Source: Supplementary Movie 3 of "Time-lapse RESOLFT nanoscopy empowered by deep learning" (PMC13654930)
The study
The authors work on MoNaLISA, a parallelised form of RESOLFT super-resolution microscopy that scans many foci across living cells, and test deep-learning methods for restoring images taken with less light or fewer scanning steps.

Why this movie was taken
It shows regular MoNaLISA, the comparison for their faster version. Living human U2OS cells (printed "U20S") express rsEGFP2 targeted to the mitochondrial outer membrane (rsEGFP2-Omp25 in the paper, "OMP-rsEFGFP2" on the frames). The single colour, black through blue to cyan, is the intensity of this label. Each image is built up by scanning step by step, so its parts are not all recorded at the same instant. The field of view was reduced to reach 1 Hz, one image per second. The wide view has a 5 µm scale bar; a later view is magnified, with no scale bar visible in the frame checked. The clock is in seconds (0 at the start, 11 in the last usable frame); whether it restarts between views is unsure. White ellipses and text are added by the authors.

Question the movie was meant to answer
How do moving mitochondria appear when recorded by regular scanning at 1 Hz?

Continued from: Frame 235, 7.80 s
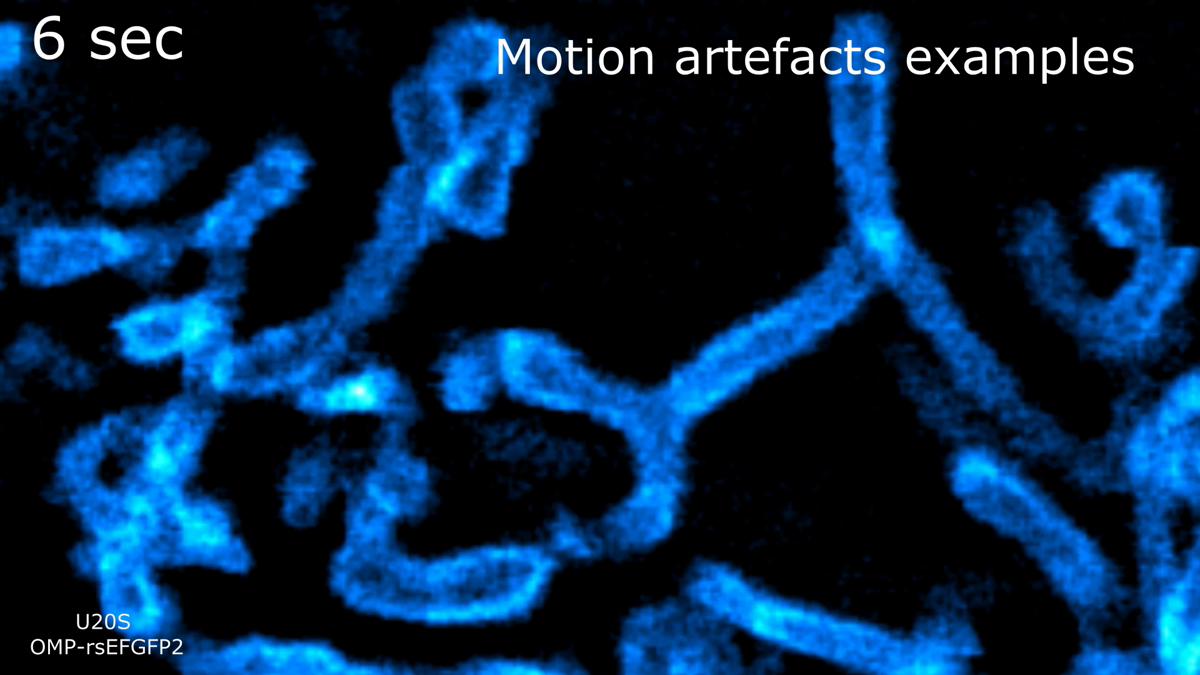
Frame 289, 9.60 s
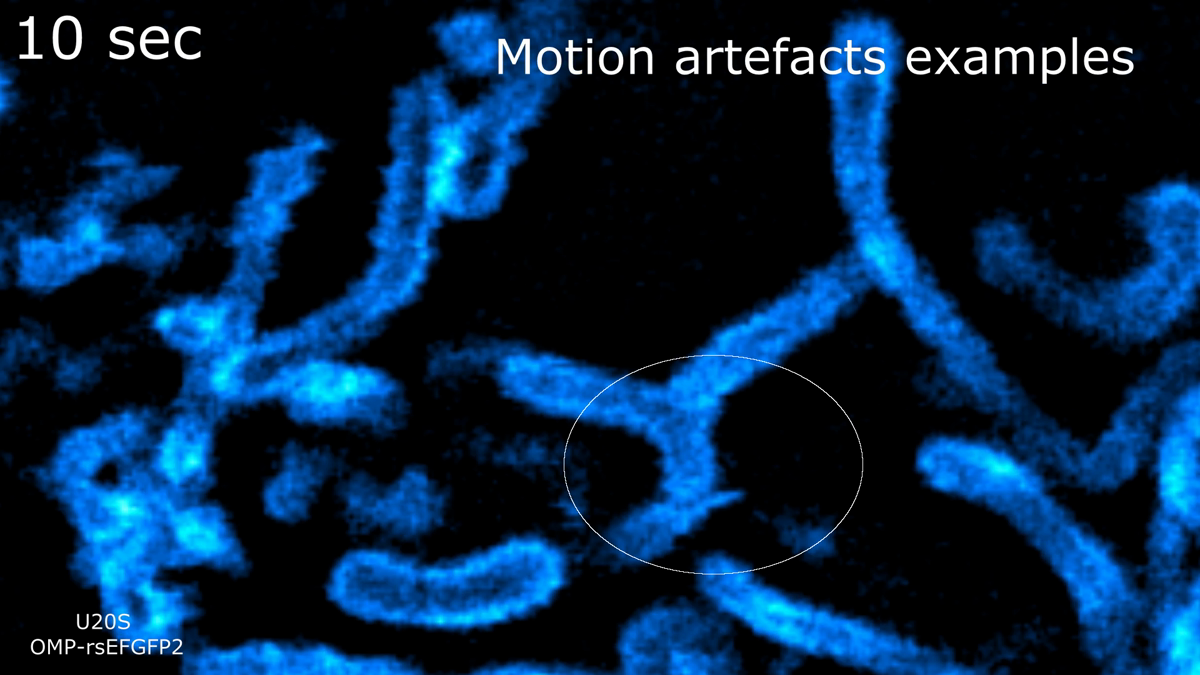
The branched tubule's lower arm flexes between the scans labelled 6 and 10 s, while its fork and the junction with the upright tubule hold, probably because a motor or tether pulls on its bend. The label skips 9 s, and the scan labelled 10 s is the one taken at 9 s, so this is three seconds. The bend's smooth outer membrane becomes jagged at 7 s, forms a blunt corner at 8 s and carries a thin sideways spike in the last scan. The bend therefore probably does shift outward, but the spikes, which the authors circle as motion artefacts, most likely come from movement during the scan and not from membrane protrusions.

The arm also loses its dim bridge to the club-shaped mitochondrion by 8 s, so brief contact or blur is likelier than the possible fusion I noted. By 8 s that mitochondrion is a rod with a rounded envelope at both ends, and its link to the curled one has faded. This could be fission, but the curled part is also dim, so tilting out of focus remains likely.

The ringed mitochondrion's break is gone by 7 s, confirming movement, and its curl then opens into an arch.

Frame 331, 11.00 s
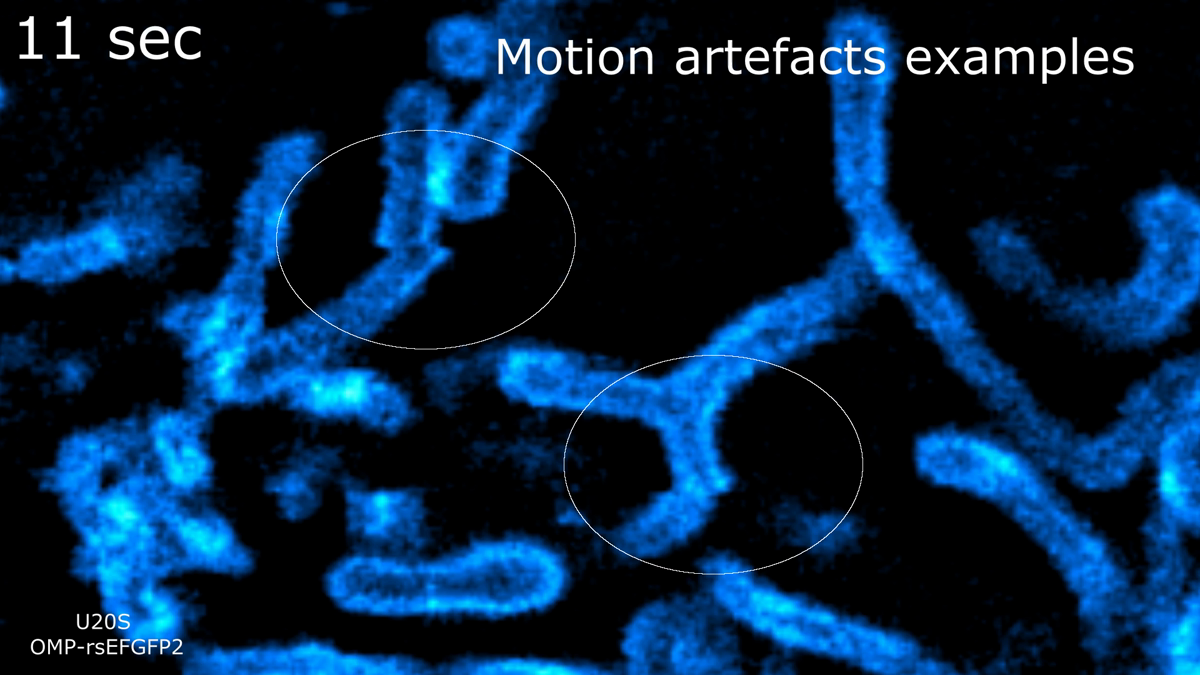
The hooked mitochondrion bends sharply again between the last two scans, labelled 10 and 11 s but taken at 9 and 10 s, while its base stays attached, probably under motor pull or cytoplasmic forces. A straight sideways step now cuts its shaft at the elbow, and the authors circle it as a motion artefact. As in the scan labelled 3 s, movement during the scan explains this better than fission. The straight tubule beside it is smoother than in the previous scan, so the whole cell did not lurch.

At the hook, the shaft ends in a rounded envelope next to another rounded tubule end, with bright signal where they abut. This reopens the possibility of two touching mitochondria, which I had thought less likely than one flexing loop.

The branched tubule's spike shrinks to a small notch, confirming that it was not a lasting protrusion, and its lower arm now shows a rounder end. The closed rod straightens and narrows at mid-length. This could be a constriction or movement, as the patch above it looks unnaturally square; no division is seen.

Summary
Mitochondria in this U2OS cell behave as a flexible, partly anchored network, outlined by rsEGFP2 on the outer membrane. In other work, kinesin and dynein pull mitochondria along microtubules while anchors on microtubules or actin hold them (PMC8077471). That would fit what is seen here, although none of these partners is labelled.

Within 1-5 s, free ends bend, curl and reverse while most branch points hold. By 10-15 s, the long tubule's distal part has swung 1-1.6 µm, its swelling has opened and tightened like a loop, and a small mitochondrion lies against it. By 19 s, the swelling has lost its visible link to the distal tubule and gained one to that mitochondrion, the branched tubule's fork has broadened, and a tubule near the network's upper edge is a row of beads.

The enlarged view replays the first 10 s (its labels run to 11 s). It shows the hooked mitochondrion flexing from a fixed base, the branched tubule's arm bending below a stable fork, and the club-shaped mitochondrion becoming a closed rod by 8 s. No fission or fusion is proven.

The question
The movie answers this clearly for appearance. At 1 Hz, steady mitochondria show smooth paired outer-membrane edges, but organelles that move during a scan look cut, stepped, striped or spiked. The long tubule is stepped at 2 s and almost smooth at 3 s. The hooked mitochondrion looks cut at 1 and 2 s, is whole in the next scans, and is stepped again at 10 s. The branched tubule's spike at 9 s shrinks to a notch by 10 s. The authors circle the hooked mitochondrion and branched tubule sites. Straight seams repeat about every 0.74 µm, matching the spacing of foci in the original microscope (0.75 µm, PMC6095837), as expected if each focus scans its own small area. Movement can therefore mimic fission or protrusion. How much a faster method would help is not answered, because no comparison is shown.

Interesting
First, the long tubule's swelling seems to change partners: its link to the distal part fades from 15 to 19 s while a neck to the small mitochondrion brightens at 17-19 s. My confidence that connections changed in the image is fairly high, but that membranes divided and fused is low; a longer, faster volume movie with Drp1 and a photoactivatable matrix marker would test it.

Second, the branched tubule's fork and the hooked mitochondrion's base hold for 10 s while adjoining parts flex, and the closed rod is touched by a neighbouring limb at 17-18 s and free at 19 s. I am fairly sure of the stability and the brief contact but not of the cause; co-imaging ER and depolymerising actin or microtubules would test it.

Third, a faint thread near the long tubule's swelling is visible from the first scan and later seems to lead to the small mitochondrion. In other cells, KIF5B pulls out thin mitochondrial tubules (PMC7478960), and such tubules can detach, in U2OS too (PMC10998583). My confidence is low to moderate; matrix and inner-membrane labels, correlative electron microscopy and KIF5B depletion would test it.

